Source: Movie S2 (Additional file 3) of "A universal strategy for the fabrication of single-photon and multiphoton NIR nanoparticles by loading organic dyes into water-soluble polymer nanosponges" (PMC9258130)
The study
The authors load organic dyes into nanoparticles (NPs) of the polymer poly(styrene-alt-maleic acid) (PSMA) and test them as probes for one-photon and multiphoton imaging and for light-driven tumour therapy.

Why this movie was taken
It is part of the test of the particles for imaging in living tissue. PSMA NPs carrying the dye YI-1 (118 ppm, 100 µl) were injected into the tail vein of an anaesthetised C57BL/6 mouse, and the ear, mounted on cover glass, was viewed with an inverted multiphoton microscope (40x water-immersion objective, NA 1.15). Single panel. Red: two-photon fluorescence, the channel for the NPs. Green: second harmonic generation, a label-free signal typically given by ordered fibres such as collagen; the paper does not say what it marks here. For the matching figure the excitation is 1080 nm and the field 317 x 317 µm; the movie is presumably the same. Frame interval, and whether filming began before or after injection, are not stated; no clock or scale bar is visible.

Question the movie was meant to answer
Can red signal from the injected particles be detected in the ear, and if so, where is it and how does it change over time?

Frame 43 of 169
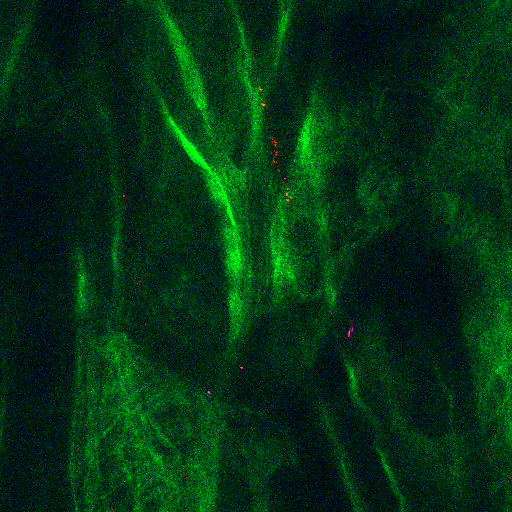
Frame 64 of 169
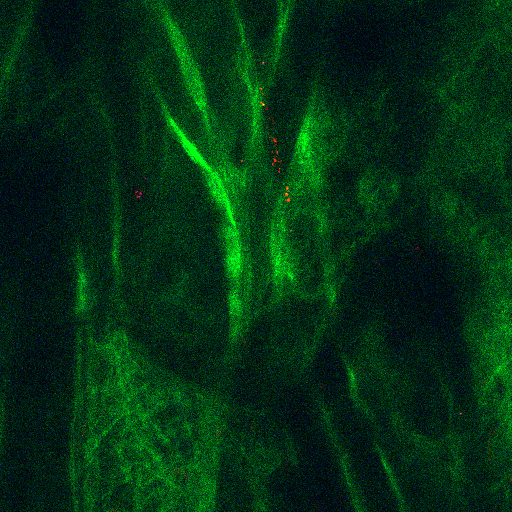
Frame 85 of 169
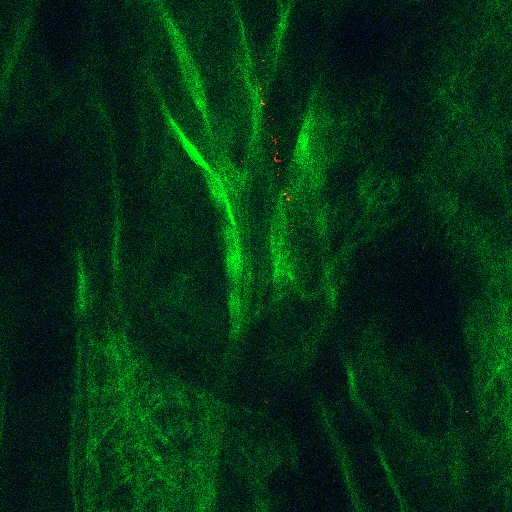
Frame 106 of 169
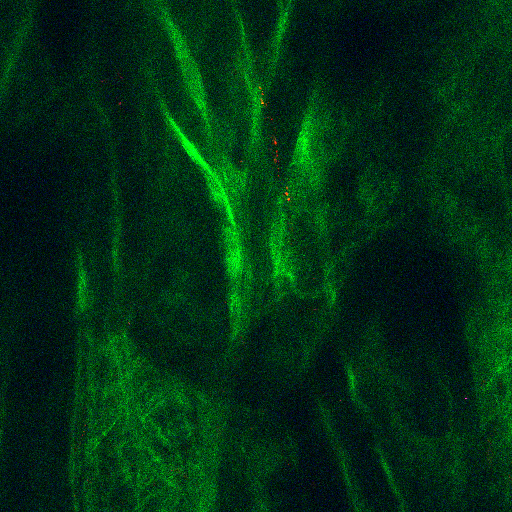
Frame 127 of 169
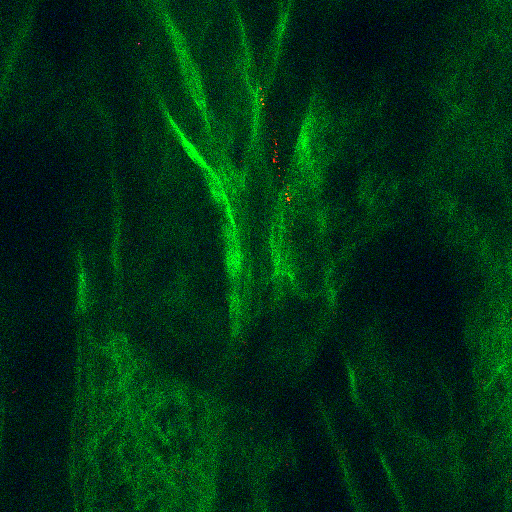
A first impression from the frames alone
Injected material shows up as separate micrometre-scale objects, with no filled plasma column. Seen: from frame 23 many discrete spots and streaks pass, some several micrometres across, yet no vessel lumen fills evenly at any time, not even at peak delivery. Established: single nanoparticles are below the resolution limit, and a well-dispersed long-circulating probe usually outlines vessels. Inference: the detectable fraction is aggregates, or blood cells carrying particles. A dispersed fraction may be too dim, quenched or already cleared. This affects what the probe reports (rare large objects rather than plasma) and raises the question of clumping or cell uptake in blood.

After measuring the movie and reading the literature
Injected dye seen mostly as specks in vessels
Dye-loaded particles injected into a mouse show up in ear vessels mostly as separate bright passing specks, with a weaker spread-out signal that is hard to separate from unseen specks, and what the specks are was not tested.

First, what is missing: no plasma tracer, cell label, serum sizing or vehicle injection exists, so what the specks are made of is untested. One check went partly against the finding. With visible specks masked, lumen signal still rises at arrival in 1 of 4 vessel regions here and 4 of 5 in the sister movie. A weak spread-out fraction is possible.

What is seen is still clear. A well-dispersed vascular probe should light the whole vessel; here the arrival is mainly discrete. Moving, non-recurring objects go from 0.45 to 4.36 per frame at frame 23. A blue channel separates them from tissue light: 0 blue-marked objects in frames 1-22, 208 afterwards, and no blue on equally bright stationary dots. The paper's Fig 3e shows two emission bands for this dye and Fig 3d one region for dye 242, and the 242 movie lacks blue. I infer that the blue-marked objects carry injected YI-1. Earlier blue-negative streaks and the strand's dots are probably endogenous.

Vessels do glow evenly in averaged images, but already before arrival. The added lumen light is 0.03-0.21 counts, whereas specks reach 255. Faint light is not clipped, and added light of 0.08 counts was recovered. In some regions the residual follows the specks frame by frame, as halo would; in the clearest rising vessel it does not. I cannot decide there.

Size is less than the reader thought. On single scan lines 186 of 208 marked objects are at the method's floor of about 2 µm and only 6 reach 5 µm; streaks are largely motion. In the sister movie 136 of 994 reach 5 µm, but everything above 15 µm lies in one vessel; elsewhere objects are no larger than cells.

I favour multi-particle objects (about 75%): clumps (45%) or dye on or in blood cells (30%). Expected particle number far exceeds visible objects, but that uses an assumed dye load. Clumping in blood cannot be told from clumping in the syringe.

The paper's Fig 4f,g shows the same isolated spots as circulating particles; the text gives buffer stability only. Fig S31 could not be opened. Nearest opened paper: quantum dots that cluster in lung vessels though stable in blood ex vivo. This is a new case of a known kind, from one movie per dye.

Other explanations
1. Carriage by circulating cells, about 30% (one of the two forms above). For: 8-14 µm bodies here (frames 40, 52) and up to 14.1 µm in most sister vessels are cell-sized. Against: 186 of 208 are <=4 px wide; bright at first arrival, though the frame interval is unknown. Not tested.
2. Clumps present in the injectate; contained in the clump explanation and not separable from clumping in blood. For: present at first pass. Against: PBS sizing and TEM in the text.
3. Plasma fraction present but dim, about 60% as a co-existing condition (raised from my first draft). For: masked rises in 1 of 4 and 4 of 5 regions; PSMA-YI-1 two-photon peak is about 750 above baseline against about 9,300 for PSMA-242 on the plotted scales (different panels, so only indicative). Against: the brighter 242 also appears mainly as objects.
4. Single particles or a rare bright sub-population, about 20%. For: 186 of 208 at the size floor. Against: expected number; some objects saturate many pixels.
5. Autofluorescent cells or artefact for post-23 objects, about 3%: onset and blue mark argue against it. It is likely for the few pre-23 streaks.
6. Display clipping, about 5%: photon-like counts, recovered added light.

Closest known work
Nearest: PMC11615809 (passages opened). Amine quantum dots are first homogeneous in lung microvessels, then form immobile clusters, though monodisperse before injection and not aggregating in blood ex vivo. Same: clustering seen in vessels despite dispersed stock. Differs: particle, organ, immobile clusters, clear initial plasma fill.
PMC9046223 (passages opened; figure not viewed): carbon dots with albumin, same kind of two-photon mouse-ear assay with SHG; vessel signal 10 and 15 s after injection, reported as vessel imaging.
PMC5914133 (passages opened): AIE dots in mouse ear, used to measure capillary diameter.
PMC6321227 and PMC10674452: abstract openings only.
Left as new: only the measured speck-dominated arrival for PSMA-YI-1 and PSMA-242, one movie each. The spectral mark is explained by the paper's Fig 3e.

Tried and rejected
An object-finder run printed nothing and was replaced. Blob area as size was rejected because flow and scanning stretch objects; single-line width used. 'Almost only specks' in my first draft was withdrawn after the masked-rise intervals. 'Masses too large for one leukocyte' was narrowed: all 13 above 15 µm are in one sister vessel. Clearance time: decay rate 0.010±0.007 per frame, no claim. Diffuse blue: no significant rise. Splice/drift: frame differences stay 13.7-14.2, no jump. Searches for polyplex/platelet clumping in the ear found no matching open paper.

